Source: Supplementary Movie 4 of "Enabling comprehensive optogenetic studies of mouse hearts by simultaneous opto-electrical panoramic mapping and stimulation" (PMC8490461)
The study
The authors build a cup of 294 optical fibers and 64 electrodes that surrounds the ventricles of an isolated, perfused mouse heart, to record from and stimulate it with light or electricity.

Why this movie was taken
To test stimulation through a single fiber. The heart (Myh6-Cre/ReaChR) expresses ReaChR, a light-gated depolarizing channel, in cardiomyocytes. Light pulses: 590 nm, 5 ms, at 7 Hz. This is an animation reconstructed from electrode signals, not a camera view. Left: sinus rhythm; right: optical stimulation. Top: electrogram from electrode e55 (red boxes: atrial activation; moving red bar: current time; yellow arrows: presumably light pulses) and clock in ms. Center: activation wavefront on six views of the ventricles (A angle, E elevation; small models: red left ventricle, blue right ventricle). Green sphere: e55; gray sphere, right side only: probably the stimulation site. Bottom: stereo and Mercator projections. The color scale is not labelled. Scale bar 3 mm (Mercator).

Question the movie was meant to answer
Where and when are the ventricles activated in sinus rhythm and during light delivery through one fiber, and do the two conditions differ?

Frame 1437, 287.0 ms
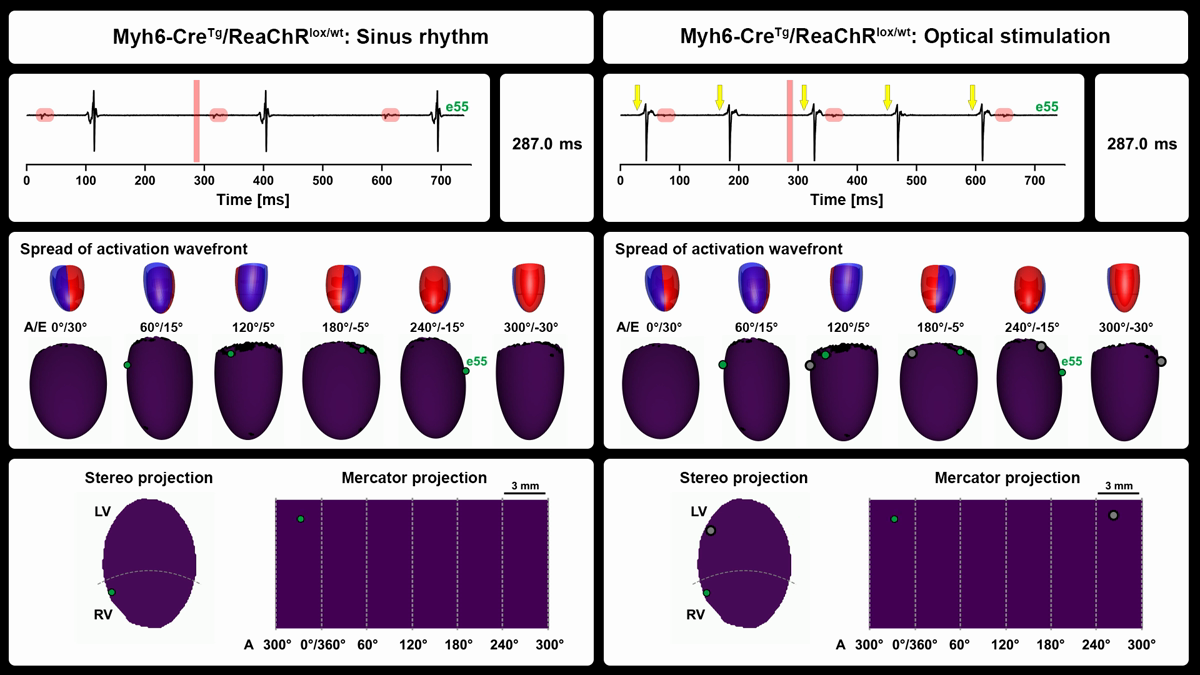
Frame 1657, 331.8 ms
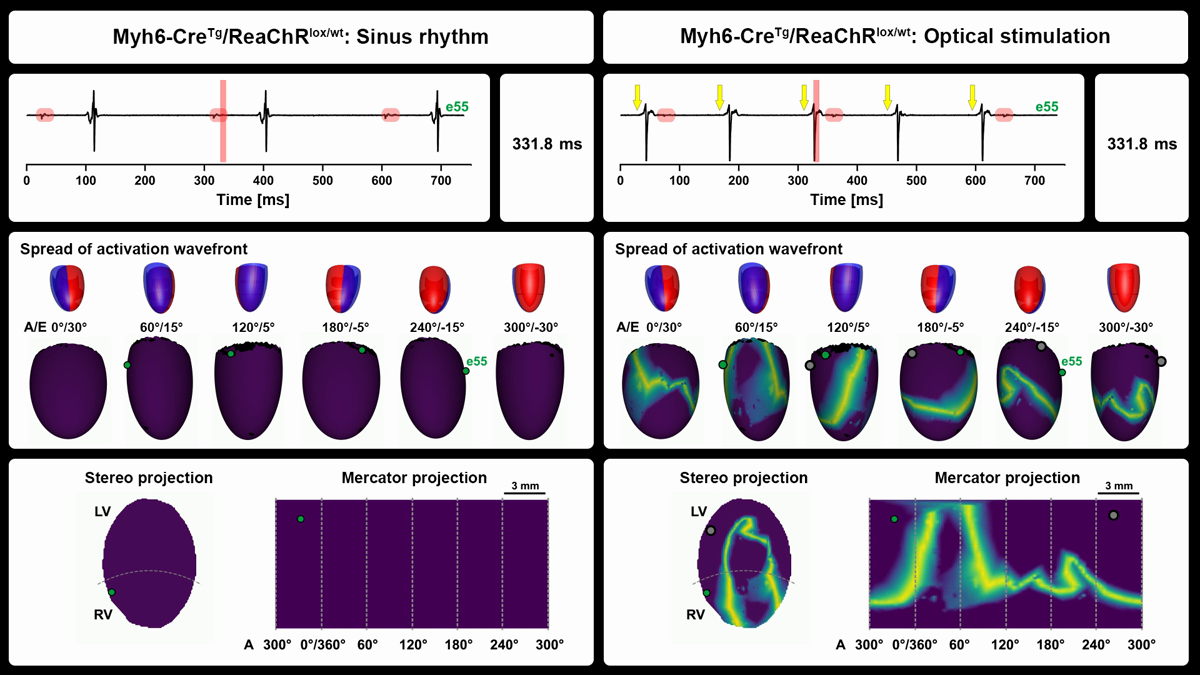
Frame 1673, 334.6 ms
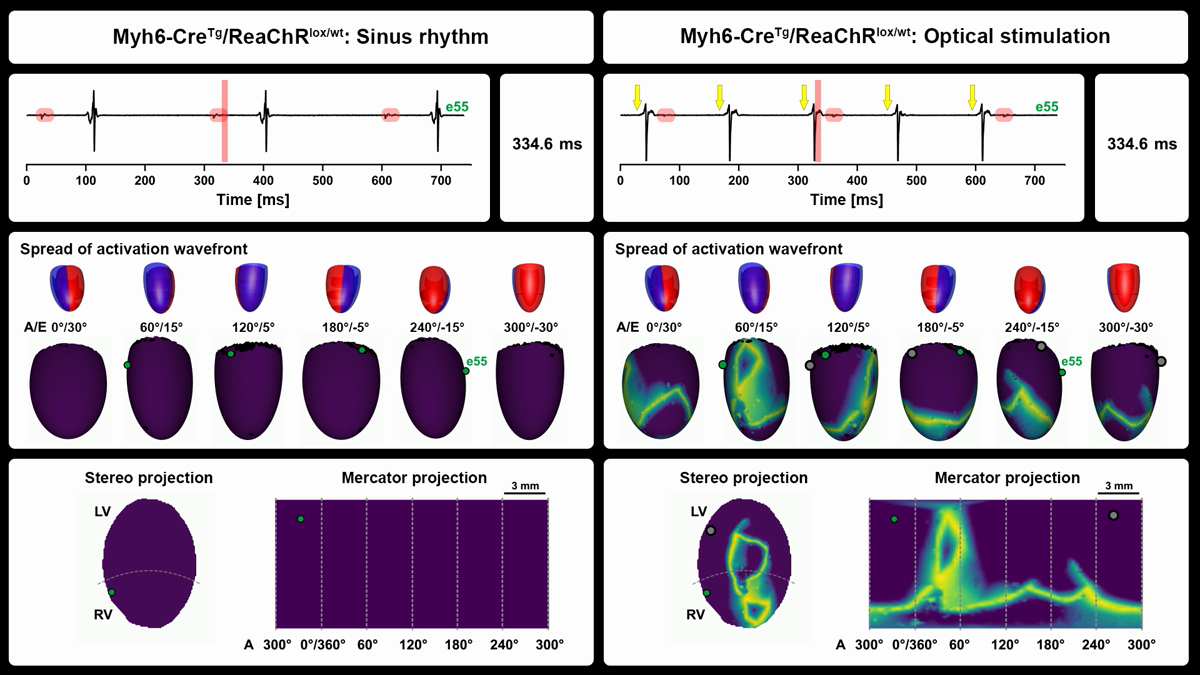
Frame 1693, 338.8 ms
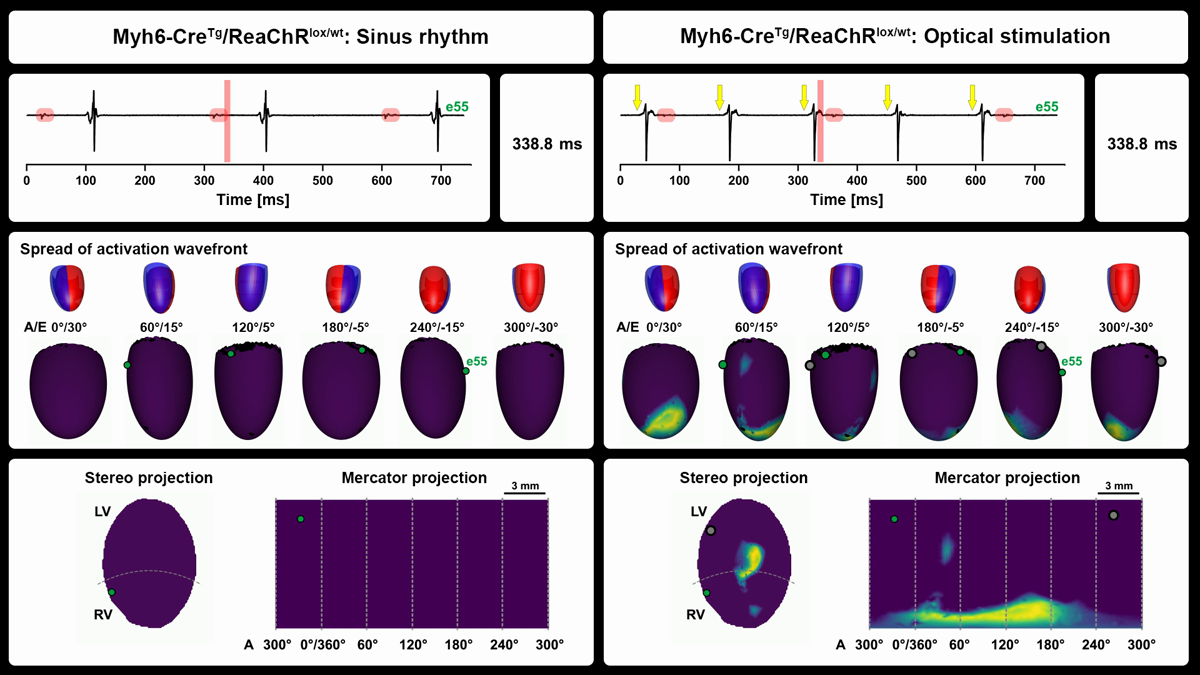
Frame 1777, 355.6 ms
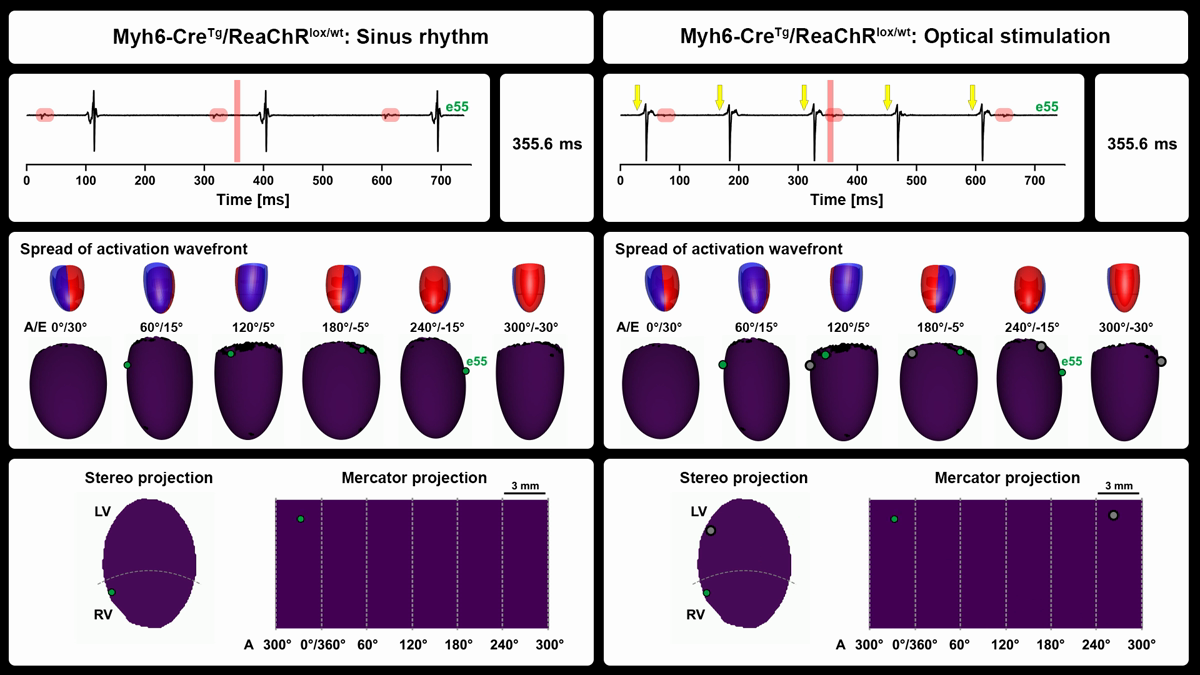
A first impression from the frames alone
Fourth paced beat takes a later lower right ventricular route, possibly because a hidden sinus impulse had entered the conduction system. From the summary (this beat is not in the contact sheets): the fourth beat starts at the same place, but its lower right ventricle fires about 4 ms later than in the other beats, and the left ventricular lag has a different shape. Seen on the trace: an atrial signal precedes pulses 2 and 4 but not 3 or 5, and relative to the paced beats it comes about 3 ms later before pulse 4 than before pulse 2. Inference: an atrial impulse could pass the AV node late and die in the His-Purkinje network (concealed conduction), leaving the right-sided Purkinje fibers refractory. The paced wave would then lose a fast route. Ordinary beat-to-beat variation or a misread electrode is the plainer explanation, and this is one altered beat of five.

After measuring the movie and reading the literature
One light-paced heartbeat spread by a different path
In one mouse heart paced by light, one beat of five reached the lower right ventricle, the apex and two left-ventricular sites several milliseconds late; the cause is untested, and the available traces do not support a hidden natural beat as the reason.

What cannot be tested comes first: no His or bundle recording and no raw traces at the delayed electrodes are available, so mechanism is inference.

The altered beat is in the movie, in 1 of 5 paced beats of one heart. Converting colour maps to activation times, the other four are nearly superimposable, apart from one early patch each in beats 2 and 5. In the fourth, activation begins at the fibre and reaches e55 on time, but the lower right ventricle is about 3 ms late (up to 6.6 ms), the apex 2 ms late, and two left-ventricular patches up to 4 and 8 ms late. A small area is slightly early, up to 0.9 ms. In all, 22% of the map changes by over 1 ms. Sinus beats of this heart repeat within about 0.2 ms, and Movie 1's electrical maps within about 0.5 ms. The observation holds, but the change is biventricular, not a right-ventricular detour.

The e55 electrogram supports it. It normally ends with a broad positive hump; in beat 4 that hump almost vanishes. Map misdetection alone would not do this, though a reference disturbance might. Activation time is defined as the steepest downstroke, so multiphasic sites can jump, as single sites do in beats 2 and 5. Part of the mapped delay may be this effect.

The proposed cause, a hidden sinus impulse leaving right Purkinje fibres refractory, is not supported. Its premise is reasonable: the atria drift against pacing (about 30.5, 32.6 and 36.8 ms after paced spikes). But beat 2 follows an atrial beat only about 2 ms different in phase, near the reading limit, and lacks the delay. Left-ventricular sites near the fibre are late, and late sites do not match early sinus sites.

Fig. 5a, uncommented by the authors, offers a longer trace. Of about 27 paced beats at e18, the twelfth has a smaller late peak and shorter tail, by eye the same type of change. The atrial marks follow even beats, so none directly precedes it, while the phase drifts gradually and neighbours are normal. If the events are of one kind, atrial timing does not determine them; they might even be one beat with inconsistent marks, which would remove this argument.

My reading: a sporadic change of internal path, with some detection exaggeration (50%); misdetection or a recording transient together 35%; sinus fusion or concealment together 15%. The deposited 64-channel traces would decide. It is a modest finding: one beat, no demonstrated mechanism.

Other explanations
1) LAT misdetection alone, about 20%. For: electrode-sized patches; single jumps in beats 2 and 5. Against: e55 waveform change; four areas together; sinus maps stable.
2) Recording or reference transient (aortic cannula reference), about 15%. For: could alter e55 and low-amplitude sites together. Against: three distinct times; flat baseline outside the complex.
3) Open fusion with a conducted sinus beat, about 8%. For: shortened terminal e55 hump; a small area up to 0.9 ms early; the atrial wave is about 108 ms before the beat 4 spike against 88 ms in sinus rhythm. Against: beat 4 is nearly all delay; no apical breakthrough is seen.
4) Concealed sinus impulse leaving right Purkinje fibres refractory (first reader), about 7%. For: the atria drift against pacing, so a slowed impulse could be near. Needs a His or bundle electrogram, AV block or timed atrial pacing: none available. Against: beat 2 follows an atrial beat at nearly the same phase with no lower-RV delay; left-ventricular sites are late too; delays do not match early sinus sites (Spearman -0.06). Conditional on being the same kind of event, Fig. 5a also speaks against it: atrial phase drifts gradually over 13 marked atrial beats, only 1 of about 27 paced beats is altered, and no atrial mark directly precedes it.
5) Motion: unlikely; blebbistatin was used.

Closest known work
Nearest opened: PMC8490461, the source, which plots an altered beat without discussing it. New here: the map of the delay in 1 of 5 beats and its link to the e55 hump.
PMC12433980 (passages opened): human-ventricle model; removing distal Purkinje reconnections lengthens retrograde activation by 18% in the Purkinje system and 8% in myocardium. Same: paced timing depends on retrograde Purkinje use. Differs: model, not sporadic, no atrial input.
PMC6117584 (passages opened): optogenetic control of ventricular activation in mouse hearts, AV delay about 70 ms. Same: light stimulation, blebbistatin. Differs: imposed changes; no spontaneous one seen in the passages read.
PMC1501098 (search opening only): changing QRS from variable fusion with retrograde invasion of the right bundle. Differs: pre-excited human heart.
PMC7034916 (abstract only): beat-to-beat electrogram variation in paced rabbit hearts tied to epicardial wavebreaks. Differs: programmed stimulation, hypothermia.
No report of this event in ReaChR pacing was found; the search covered titles and abstracts only.

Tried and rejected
- Repeated or spliced paced frames: rejected; LATs and e55 differ between beats.
- Common-mode glitch at one instant: new LATs fall at three times; not fully excluded.
- Delay confined to early sinus (Purkinje exit) sites: rho -0.06; against paced LAT rho 0.18 (pixels are interpolated, so P values are not meaningful).
- Delay as a function of atrial phase: beat 2 argues against it, Fig. 5a conditionally.
- Pulse timing from sphere and arrows: too coarse and irregular. Spike intervals alternate 140.9/143.0 ms, cause unknown; normal beat 2 shares this, so it does not explain beat 4.
- Optical maps in Movie 1 have 1-3% of area over 1 ms, so small patches like those in beats 2 and 5 are ordinary; 22% is not.

